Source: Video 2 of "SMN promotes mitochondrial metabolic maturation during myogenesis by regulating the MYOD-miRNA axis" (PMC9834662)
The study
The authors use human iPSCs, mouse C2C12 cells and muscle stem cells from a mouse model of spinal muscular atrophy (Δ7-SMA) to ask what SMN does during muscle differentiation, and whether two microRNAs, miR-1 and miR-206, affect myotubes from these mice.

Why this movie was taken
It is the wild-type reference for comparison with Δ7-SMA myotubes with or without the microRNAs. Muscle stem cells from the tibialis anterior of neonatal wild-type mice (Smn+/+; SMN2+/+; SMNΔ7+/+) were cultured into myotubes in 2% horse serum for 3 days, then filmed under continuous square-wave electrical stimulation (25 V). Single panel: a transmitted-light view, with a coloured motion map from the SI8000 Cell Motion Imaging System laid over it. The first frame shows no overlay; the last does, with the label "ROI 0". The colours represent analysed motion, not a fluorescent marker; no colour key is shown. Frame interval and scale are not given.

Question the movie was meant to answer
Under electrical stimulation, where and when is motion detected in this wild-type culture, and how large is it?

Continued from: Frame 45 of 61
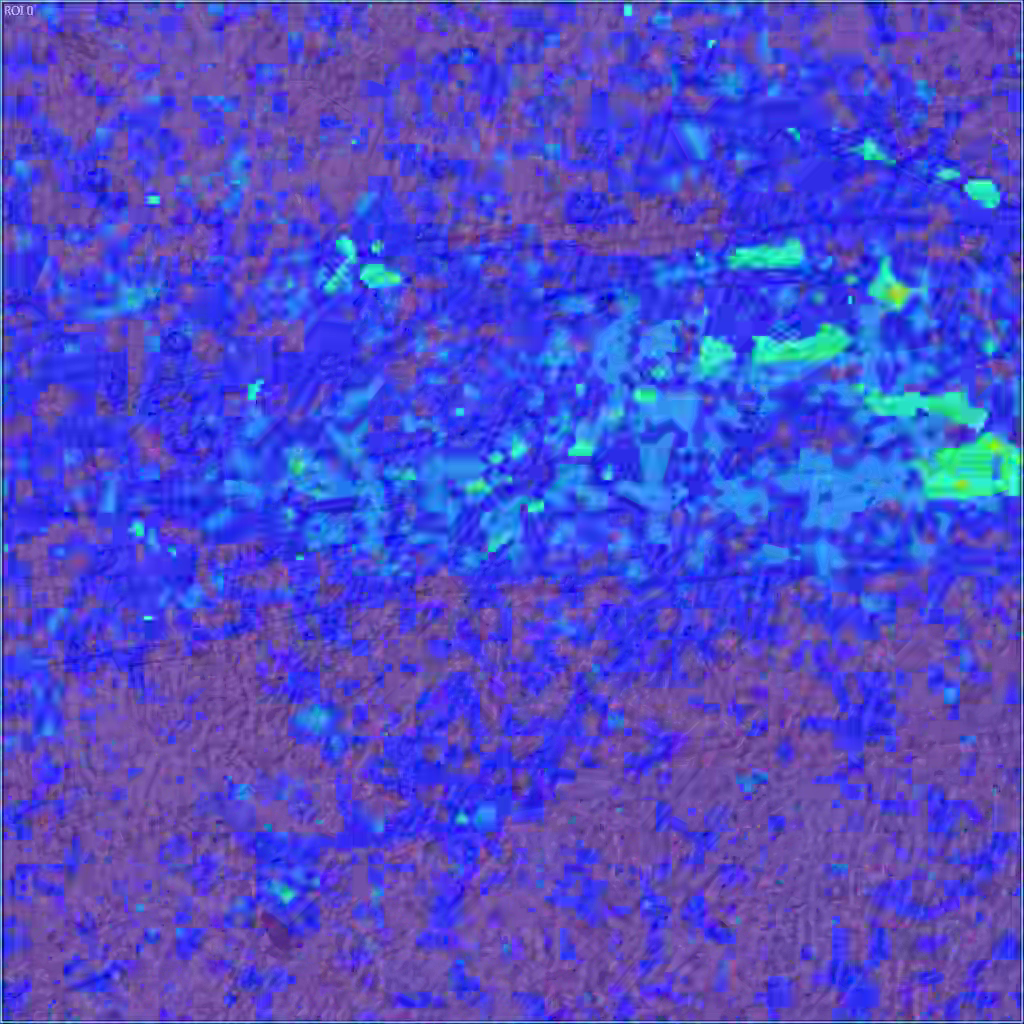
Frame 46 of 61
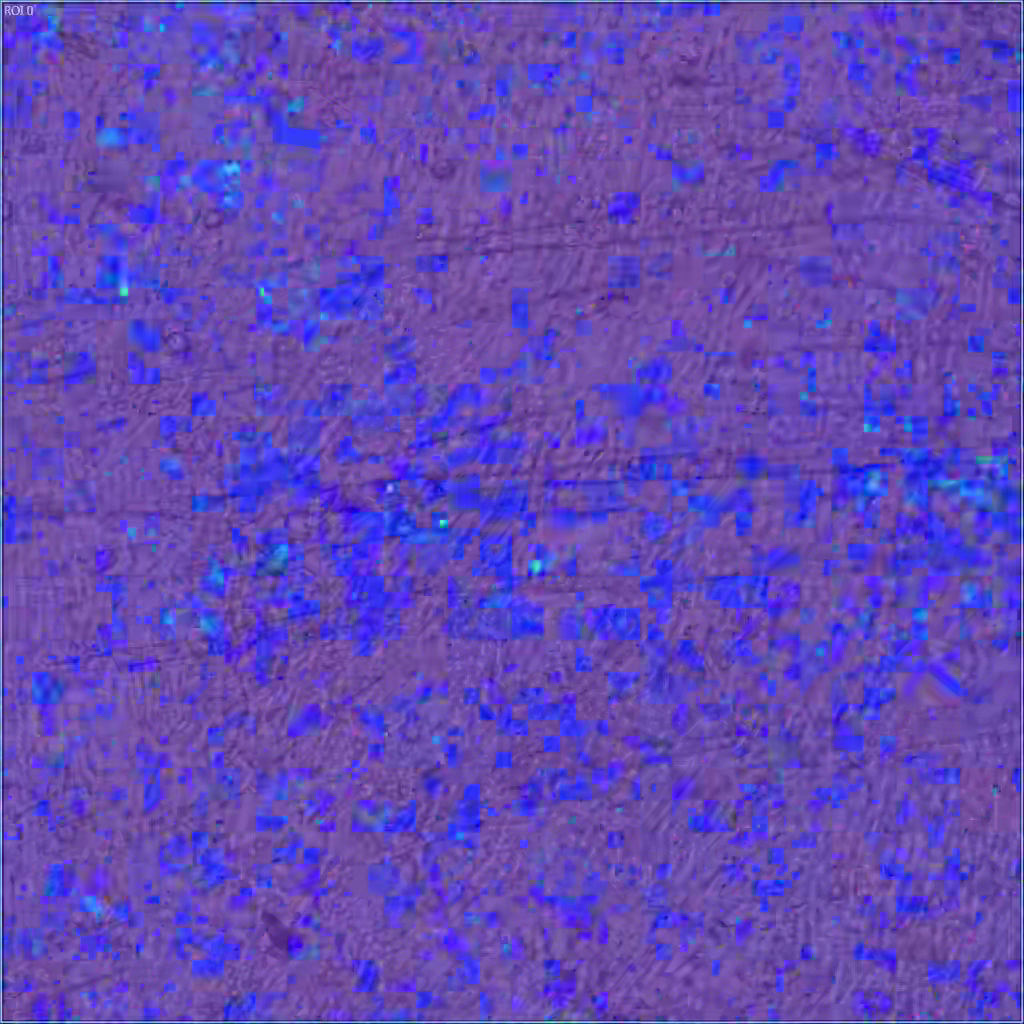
The bundle's partial recoil is over within about one frame, and the culture is nearly still again, but still contracted. The bands along the myotube axes have gone, together with the broad surround. A weak cluster remains where the bundle's strongest band was one frame ago, perhaps the last of that movement. The outlying patches have also faded; most other specks ignore the axes and are probably background.

The sequence of strong movement, pause, weaker movement and quiet repeats the first contraction, and could be misread as a complete twitch. The unanalysed recording of this field shows otherwise: the outlying cells remain fully displaced, and the bundle, its surround and the opposite side have not reached their resting positions. Sustained displacement with little motion implies that force is still balanced against stretched attachments, probably because calcium stays high enough to keep some cross-bridges cycling. A long stimulus phase or a rapid pulse train could do this, but pulse timing is not shown. If so, the main release should still follow near frames 47 to 48.

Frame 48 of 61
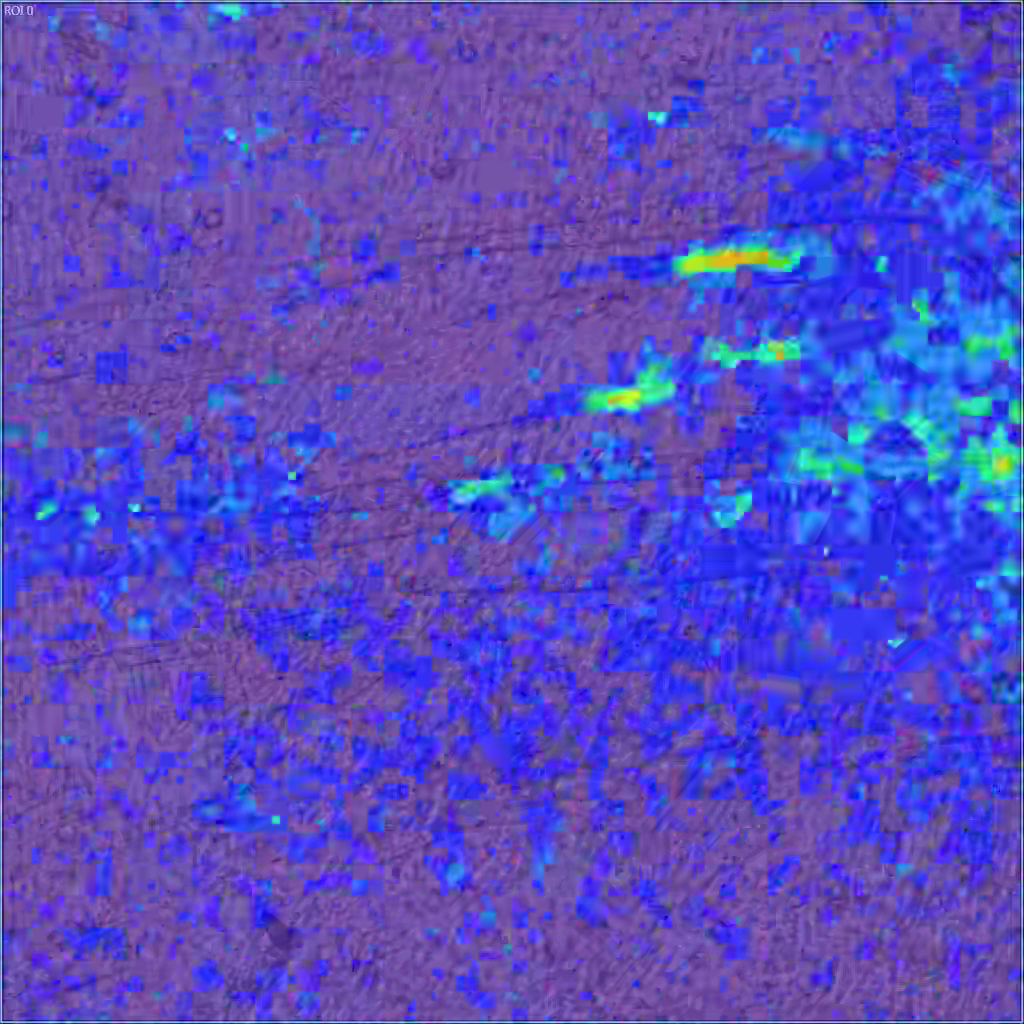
The myotubes start releasing on schedule, four to five frames after the main contraction, just as they did at frames 15 and 31. The map's stronger signal could suggest a second contraction, but in the unanalysed recording of this field the bundle moves back toward its resting position, from a displacement it had held since its partial recoil. The map shows how fast cells move, so a quick release can look stronger than the earlier, partial one even though it returns them to rest. Its recurrence at the same delay ties it to the cycle, perhaps to the end of a stimulus phase, or to calcium falling below the level needed to hold force.

The movement builds over two frames: weak streaks appear along the myotube axes at frame 47, with patchy weak motion beside the bundle, then strengthen in roughly the same segments as the bundle's broad surround joins in. The main contraction started in one step; a slower build is expected if cross-bridges detach at different moments in different cells. The opposite side moves weakly, the stretch between stays mostly quiet, and the outlying myotube has not yet let go, so release is again uneven between sites.

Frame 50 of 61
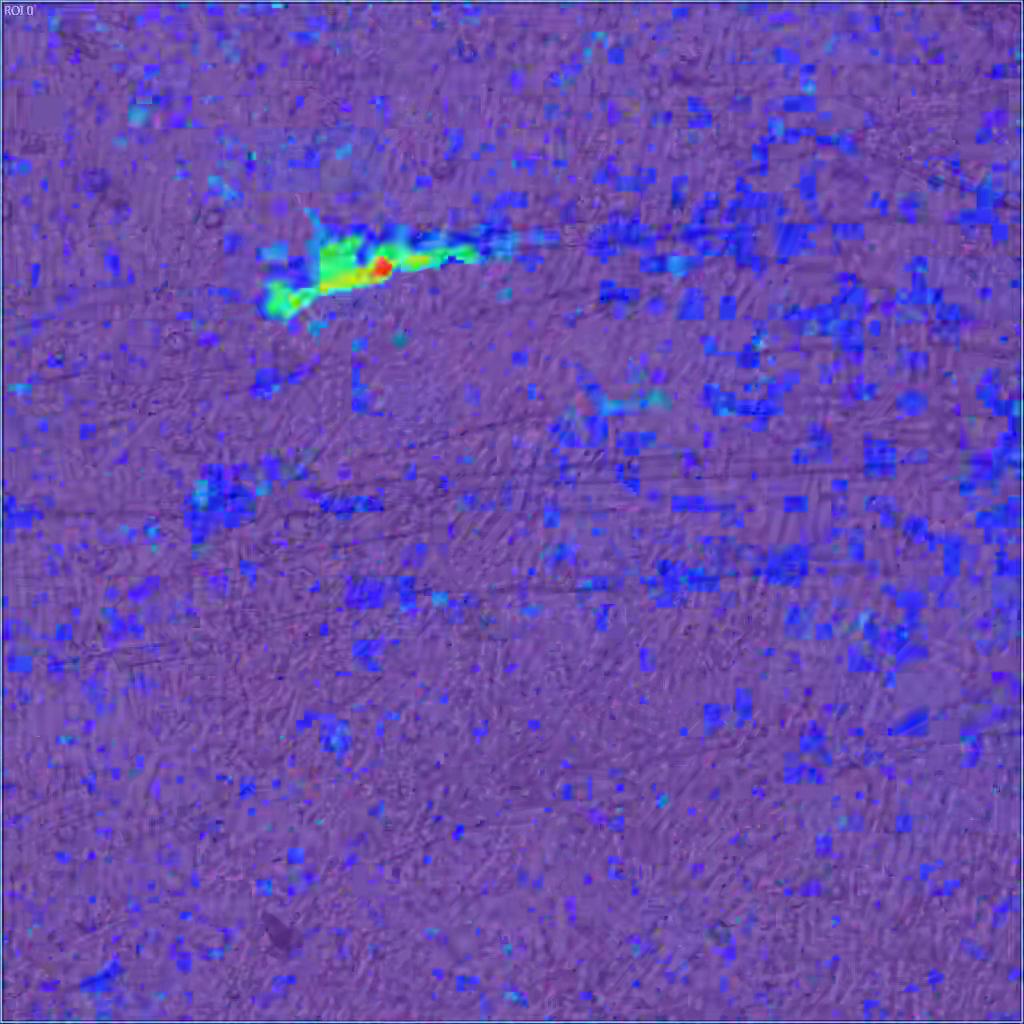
The bundle finishes its release while the outlying myotube, or a small group there, lets go late and keeps moving. At frame 48 motion lies in a neighbouring stretch of roughly the same long edge; one frame later that stretch quietens and the outlying one becomes the strongest in the field. By frame 50 the bundle shows only scattered specks, while the outlying band has lengthened and gained a fringe on one side, probably dragged neighbours.

These cells had stayed displaced since frame 43 and now travel back, as the unanalysed recording of this field shows, so they are relaxing rather than contracting late. The handover has followed all three contractions, so it probably reflects a stable local difference in calcium clearance, sarcomere properties or attachment. At frame 43 separated sites started together, so a general failure to respond promptly explains it poorly. The order, neighbour first and outlying stretch second, fits a stretch being freed when the adjoining one lets go, though slow relaxation of its own sarcomeres would look the same.

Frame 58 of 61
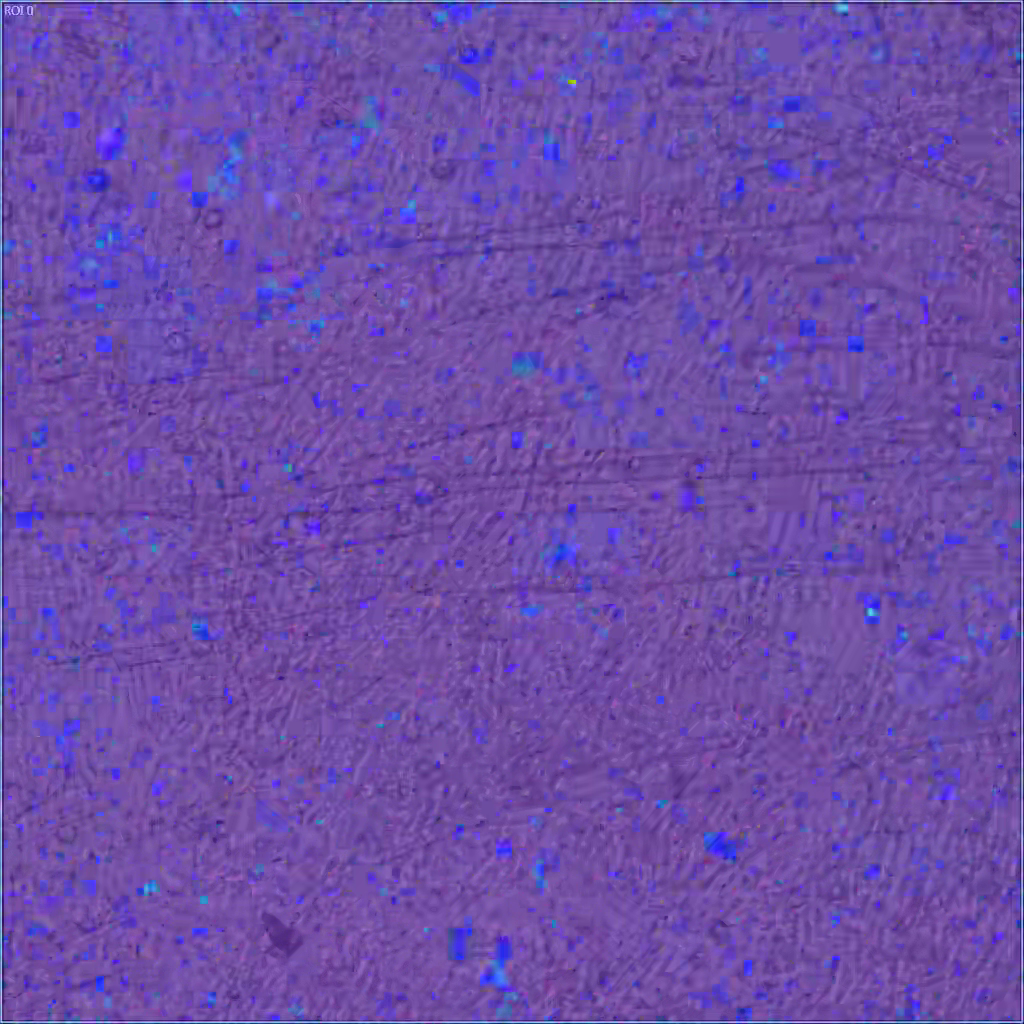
The myotubes have relaxed and are resting before the next contraction. The outlying myotube or small group again stops last: its continuous band breaks into short, weaker segments along the same axis by frame 51 and no distinct band remains by frame 53. After all three pairs its motion has ended this way, as expected if calcium clearance and elastic recoil finish at different moments along the cell. A weak cluster at one end of the bundle fades alongside it, and no bands return.

The weak, field-wide specks peak near frame 55, about 12 frames after the main onset, much as they did near frames 21 and 39. They therefore seem tied to the cycle, but they also cover areas that barely moved during contraction and ignore myotube axes, so myotube recoil explains them poorly; a tiny field shift or periodic compression effect is likelier. The culture is very quiet by frame 58, and the 16-to-17-frame cycle predicts another contraction near frames 59 to 60.

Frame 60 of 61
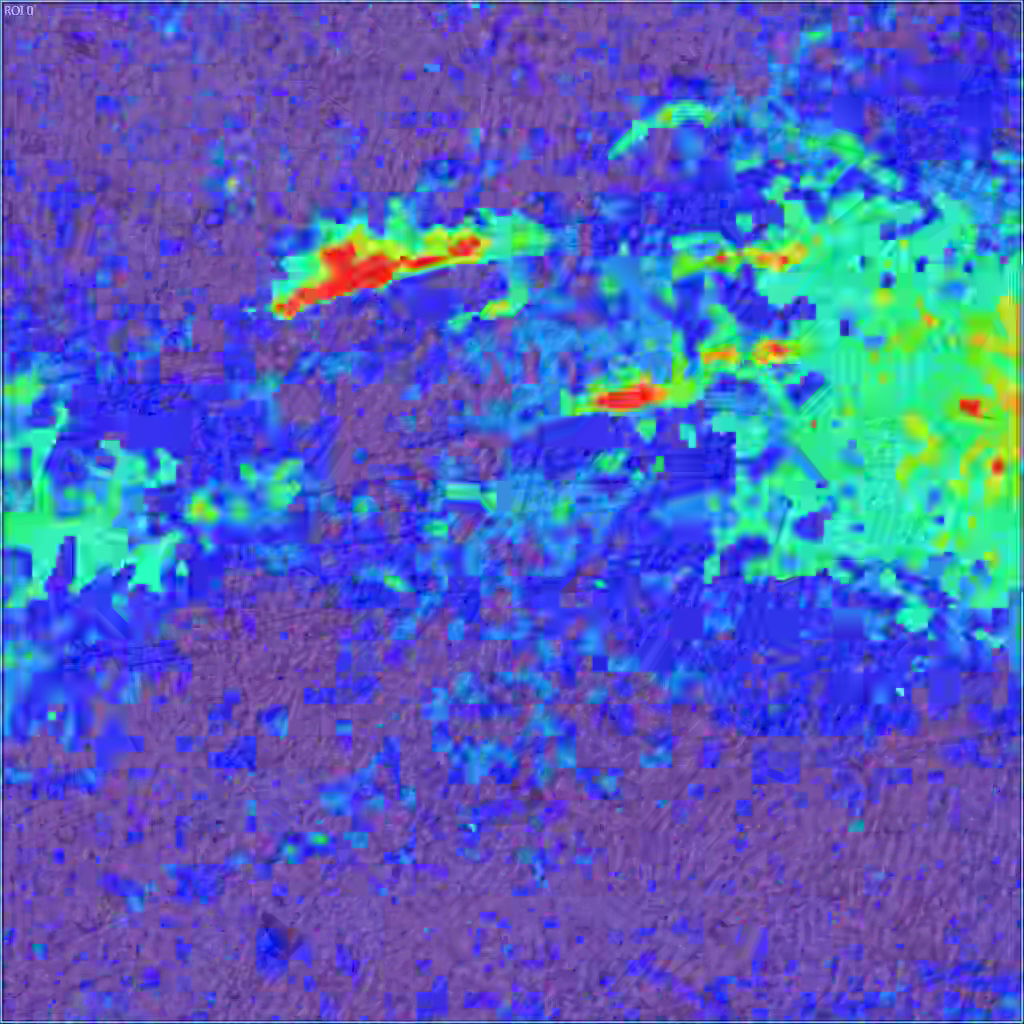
The myotubes contract a fourth time on schedule, going from rest at frame 59 to strong motion one frame later. Main onsets at frames 10, 27, 43 and 60 are 17, 16 and 17 frames apart. That regularity, with the bundle, a separate myotube or small group and the opposite side starting together, fits field pulses releasing calcium in many cells at once; paced timing is now hard to explain by chance, though there is still no pulse marker.

The narrow streaks along myotube axes again move most, while the broad area around the bundle moves moderately and fades outward, probably as attached cells and matrix are pulled. Much of the stretch between the two sides moves weakly, and large areas beyond stay near background.

Motion at the bundle is only about half as high on the map's scale as at frame 10, but frame 27 was also lower and frame 43 then nearly regained the first level. This alternation probably reflects which part of a fast shortening each frame catches, not fatigue. Strong motion after three cycles suggests that wild-type myotubes recover excitability and calcium stores between contractions. The map cannot give force, and the staggered release, if it recurs, would fall after the movie ends.

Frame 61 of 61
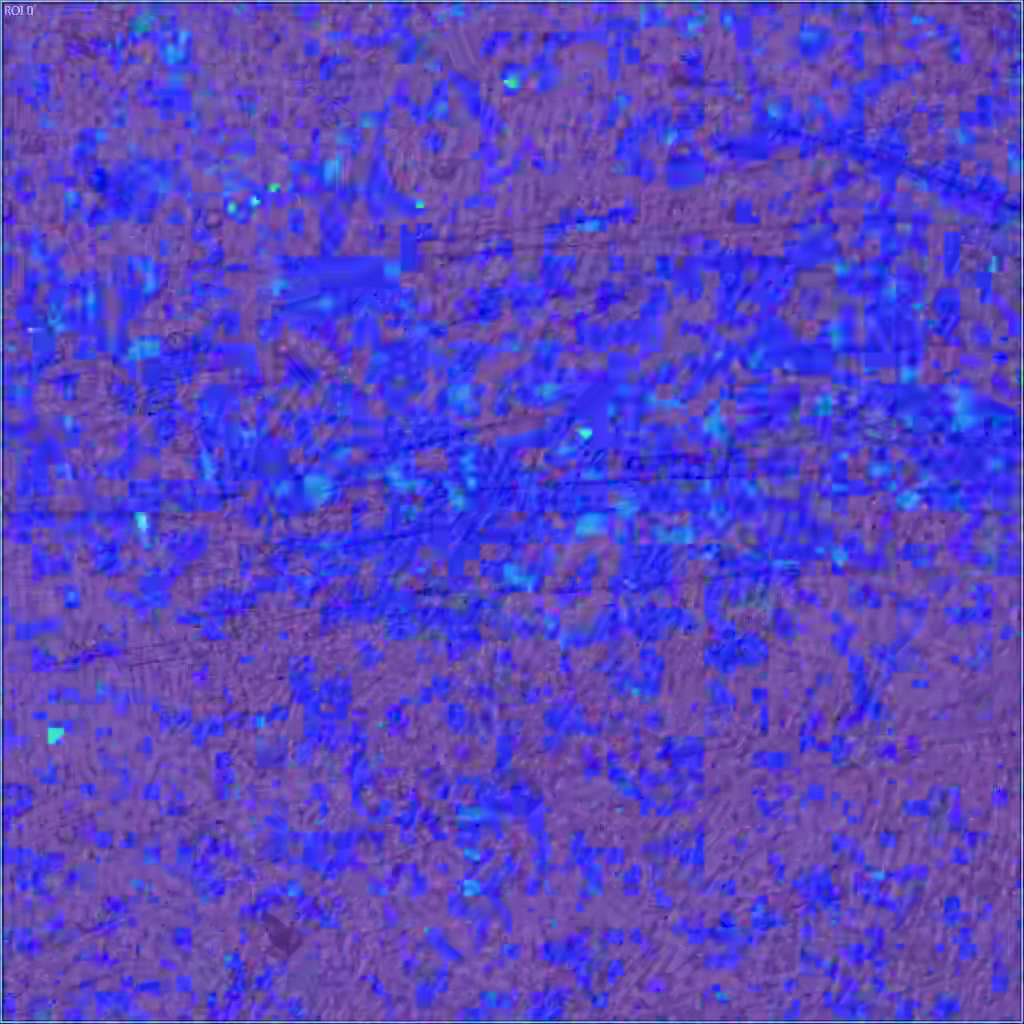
The myotubes stop moving one frame after the fourth contraction begins, because they have reached and are holding their contracted position rather than because they have relaxed. Motion at the bundle, at the outlying myotube or small group, and on the opposite side falls together to near background, as it did after the first and third main contractions, and the dragged surround stops too. In the unanalysed recording of this field, all three sites remain displaced, the outlying cells as far as in each earlier contraction; that repeatability argues against fatigue, at least there. Weak, patchy motion remains densest through the zone of long myotubes, which could be slight settling while cross-bridges hold tension, though much of it ignores their axes and may be noise. The outlying cells lack the short moving segment seen at frame 44, so that detail of uneven settling does not recur every cycle.

The movie ends before this contraction is released. Across it, wild-type myotubes show four regularly spaced, spatially uneven contractions, as field pacing would produce, three of them followed by a hold and a staggered return; force, and displacement in real units, remain unmeasured without a scale or key.

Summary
Wild-type myotubes, formed as muscle stem cells fused during three days in low serum, contract, hold and release in a repeating cycle under stimulation. In skeletal muscle generally, depolarisation is sensed by Cav1.1, which triggers calcium release through RyR1 (PMC6053751) and lets myosin pull on actin; SERCA then clears the calcium. None of these steps is imaged here, only the resulting movement.

Main onsets fall at frames 10, 27, 43 and 60, each going from near rest to strong motion within one frame at separated sites. Motion then drops. After the first three onsets the bundle's core recoils part of the way within about two frames, while the outlying myotubes and opposite side stay displaced. Four to five frames after each of these onsets a second movement begins (frames 15, 31 and 47–48). The unanalysed recording of the same field shows that it returns cells toward rest, so it is release, not a second contraction. Release is staggered: an outlying myotube or small group lets go last (frames 16–18, 32–34 and 49–51). True rest follows, and the movie ends with the fourth contraction still held. Broad movement around the bundle is probably attached cells and matrix being dragged.

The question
The movie answers this partly. *Where* is fairly clear: motion is strongest in bands along myotube axes, at a bundle, an outlying myotube or small group, and the opposite side (frames 10, 27, 43, 60), while large areas stay near background. Low motion need not mean no contraction, because evenly shortening, anchored myotubes move little and held myotubes do not move at all. *When* is clear in frames, with main onsets 16–17 apart and releases starting at 15, 31 and 47–48, but not in seconds. Pacing is likely but unproven without a pulse marker. *How large* is answered only relatively: main contractions move fastest, exceeding recoil, release and rest. In the unanalysed recording the tracked displacements peak at only about 0.2% of the field width, both in the bundle and in the outlying cells; without a scale or colour key, speed and force cannot be read. Frame sampling probably explains why onsets at frames 27 and 60 look weaker than at 10 and 43. This movie alone cannot support a comparison with Δ7-SMA.

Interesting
1. The myotubes stay displaced for about five frames although the map is nearly quiet, so a motion map can make held contraction look like rest and release look like a second beat. I am confident of the hold and return, but not of what sustains them: a long stimulus phase, a rapid pulse train or slow calcium clearance. Recording pulses and calcium together, then changing pulse width, would test this; release that follows the end of a longer pulse would support the first.

2. The same outlying band releases late in all three cycles (frames 17, 34, 50), yet these cells contract promptly with the bundle (frames 10, 27, 43, 60). They move mostly sideways across their long axis, so a slack or loosely attached stretch freed by its neighbour is possible; slower calcium clearance or longer-holding sarcomeres could also explain the delay. I am confident of the lag but not of its origin. Calcium imaging, then α-actinin staining of the same cell, could separate these.

3. The broad area around the bundle starts and stops moving with the myotubes at each main contraction, so contractile cells probably drag passive neighbours; moving area would then overestimate contractile area. I am moderately sure. Calcium imaging with myosin heavy chain staining, or severing one myotube by laser, would test this.

